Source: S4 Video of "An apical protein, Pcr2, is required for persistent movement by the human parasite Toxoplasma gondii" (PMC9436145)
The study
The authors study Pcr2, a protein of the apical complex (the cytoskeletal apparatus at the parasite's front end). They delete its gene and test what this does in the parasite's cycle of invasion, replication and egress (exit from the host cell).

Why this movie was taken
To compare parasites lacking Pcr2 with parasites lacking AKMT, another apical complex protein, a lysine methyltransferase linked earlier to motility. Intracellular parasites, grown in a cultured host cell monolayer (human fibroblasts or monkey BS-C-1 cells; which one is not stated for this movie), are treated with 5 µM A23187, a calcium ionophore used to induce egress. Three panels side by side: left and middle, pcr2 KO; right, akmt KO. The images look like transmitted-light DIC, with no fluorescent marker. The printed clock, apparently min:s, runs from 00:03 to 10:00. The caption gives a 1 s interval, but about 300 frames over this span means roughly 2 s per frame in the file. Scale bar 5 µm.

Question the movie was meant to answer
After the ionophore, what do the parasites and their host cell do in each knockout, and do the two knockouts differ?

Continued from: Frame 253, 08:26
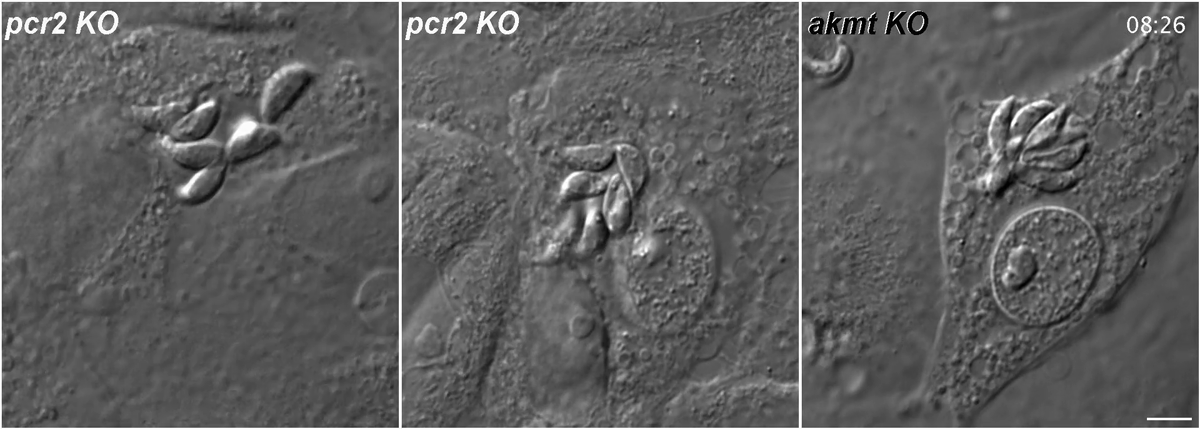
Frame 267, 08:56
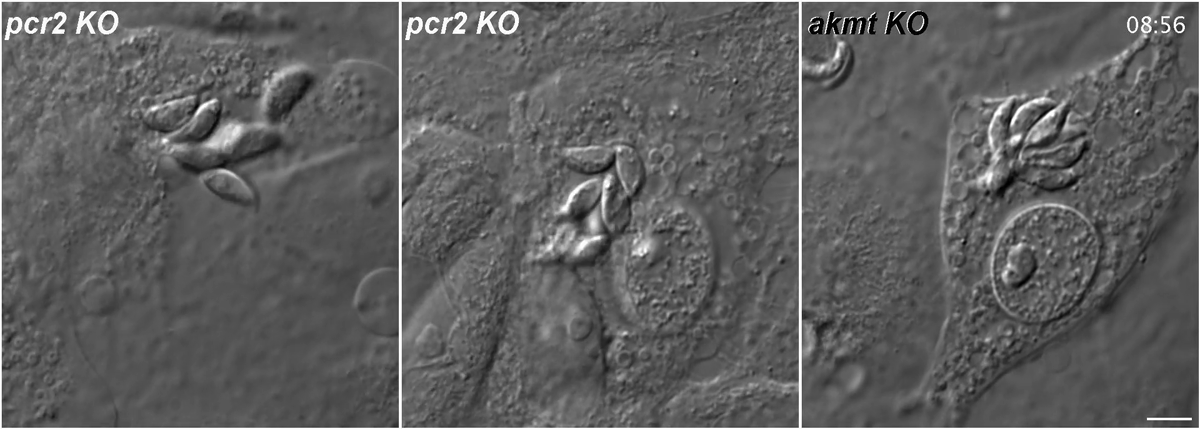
The *pcr2* KO parasites are now turning on the spot, which shows force generation without net travel. In the left vacuole, the parasite that had just pushed out pivots around the lower edge of the group. By about 08:42 it points toward the opposite side, then it tips up on end through 08:50 and lies down again by 08:56. A narrow gap now seems to separate it from its sisters, so it may have come off the basal tether, yet it stays within about a body length. A central sister also rears upright by 08:30 and lies flat by 08:56. In the middle vacuole, one tachyzoite swings from crosswise to steep by 08:37, then slants back, and its lower neighbour drops flat between 08:50 and 08:56.

If the left cell is free, tethering alone cannot explain its failure to leave; thrust is probably interrupted before it becomes steady gliding.

As focus rises, the speckled body beside the left group's other displaced parasite proves to be a thin-walled sphere some 9 µm across with loose granules inside. This is probably a large bleb of the host surface, which again marks that host as damaged. The *akmt* KO fan and the separate curled cell do not move.

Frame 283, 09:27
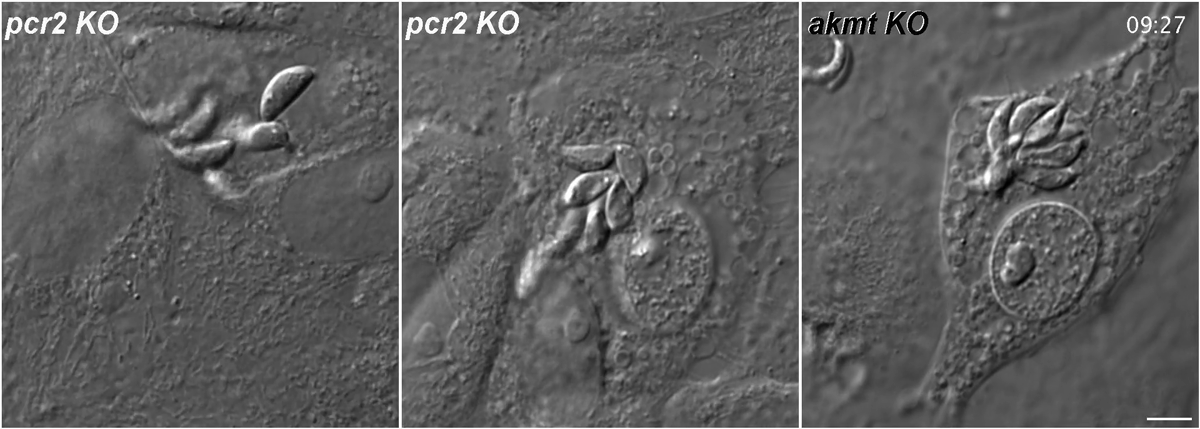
A *pcr2* KO tachyzoite in the middle vacuole now makes that vacuole's clearest outward push. The push comes from the outermost parasite at the rosette's lower end, the one that had jutted out and then lain blurred and nearly still: between about 09:23 and 09:27 it swings round and lunges a few micrometres beyond the group toward the neighbouring cell, its inner end still near its sisters. It lies out of focus while they stay sharp, so it has probably angled into another plane. A different sister beside it had swung from flat to steep by about 09:09 and then kept that posture, so the two cells act at different times. Whether the push will stall is not yet visible.

In the left vacuole, the displaced parasite that I thought might be free repeatedly tips up and lies down, clearly outstretched again at 09:20, while its nearest sister also rears and rolls. Focus swings blur some of these turns, but similar planes at 09:16 and 09:20 show real reorientation. Neither travels away, fitting intermittent actomyosin force that does not become sustained gliding.

The *akmt* KO fan stays fixed despite its host's lysis.

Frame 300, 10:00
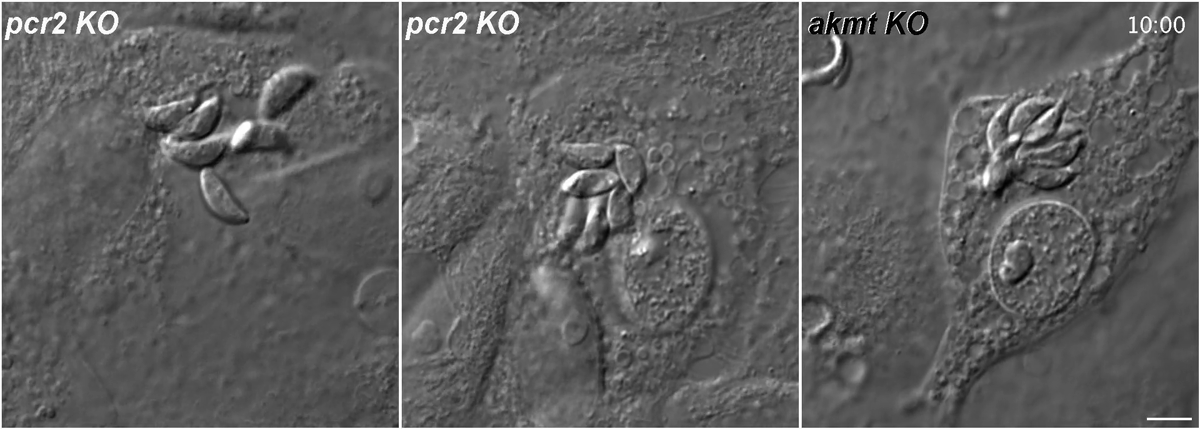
The *pcr2* KO parasites are still generating force as the recording ends, and still not converting it into steady gliding. In the middle vacuole, the parasite that pushed outward at 09:27 shifts only another couple of micrometres over the neighbouring cell by about 09:38, then fades to a blur while its sisters stay sharp. It has probably tilted or climbed out of plane; it now looks separated from the rosette, but its attachment and its position relative to the host membrane cannot be resolved.

In the left vacuole, the lower displaced parasite is tipped up until about 09:43 and outstretched by 09:49, then stops. Refocusing blurs that step, but a sister rearing between 09:49 and 09:55 is real, since its neighbours stay in similar focus.

The *akmt* KO fan remains fixed beside its lysed host's nucleus. Over these ten minutes, both mutants fail to disperse: *pcr2* KO parasites move in interrupted bursts, whereas tethered *akmt* KO parasites barely start. The underlying defect, whether in motor force, adhesion or secretion, is not shown.

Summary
*Toxoplasma* normally leaves its host by coupling calcium-triggered secretion, which helps break the vacuole and host membranes, to actomyosin-driven gliding. At 00:03 both knockouts sit in compact rosettes. After ionophore all three infected hosts deteriorate: the middle *pcr2* KO host's nucleus turns granular from about 00:50, the *akmt* KO host's from about 01:08, and the left *pcr2* KO vacuole's border breaks up amid vesicles from about 01:30. This fits lysis by secreted perforin, though this movie carries no lysis marker.

The parasites then behave differently. A *pcr2* KO tachyzoite first swings at 01:01–01:09, and further bursts follow near 02:50, 04:00 and 04:45. In the left vacuole one pushes outward at 05:32–05:36, then stalls, and another follows at 08:19–08:26. A middle-vacuole parasite pushes beyond its group at 09:23–09:27. Turning and rearing continue to the end, without sustained gliding. The *akmt* KO fan keeps its layout apart from slow tilts while its host shrinks around it. At 10:00 most parasites remain clustered in all panels.

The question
Largely answered for behaviour, not for mechanism. After host damage both knockouts fail to disperse, but they differ: *pcr2* KO parasites move in interrupted bursts, whereas the *akmt* KO rosette barely moves. The frames at 02:15 show host damage without exit; comparing 05:16, 07:38 and 10:00 shows *pcr2* KO parasites displaced outward while the *akmt* KO fan persists. In the study's companion recording of the same stimulus, wild-type parasites scatter within about a minute, as their host nucleus turns granular, so both mutants fail after lysis. This suggests Pcr2 loss impairs sustained motility and AKMT loss impairs its start. Earlier work agrees for AKMT: less than 1% of vacuoles dispersed in ten minutes although about 90% were permeabilised and microneme secretion was normal [PMC3164638]. The evidence here is two vacuoles against one, with shifting focus. Calcium, adhesion and motor force are not measured, so the failing step remains open.

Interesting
First, *pcr2* KO sisters move at different times, so each may switch its motor on and off independently. I am fairly confident of the asynchrony, less so of the cause. Imaging calcium and F-actin in single parasites would show whether stalls follow lost signal or lost actin flow.

Second, the granular host nuclei shrink. The *akmt* KO host's falls from roughly 17 to 12 µm across, the middle *pcr2* KO host's from about 13 to 10 µm, and the *akmt* KO host's margin draws in by some 5 µm. In a companion recording, a *pcr2* KO host nucleus that turns granular also takes up a membrane-impermeant DNA dye, and in another a wild-type host nucleus shrinks too, so this looks like a consequence of host lysis rather than of either mutation. Ion entry could condense chromatin; z-stacks, with ionophore-treated uninfected cells as controls, would test this.

Third, *akmt* KO sisters stay joined around a central knot, probably the residual body, as reported after natural egress of this mutant [PMC3164638], so tethering may add to weak thrust. Confidence is low. Laser-cutting the connections would test it. So would tracking the two separate parasites beyond that host, one of which pivots by 07:38, if fluid flow is controlled.

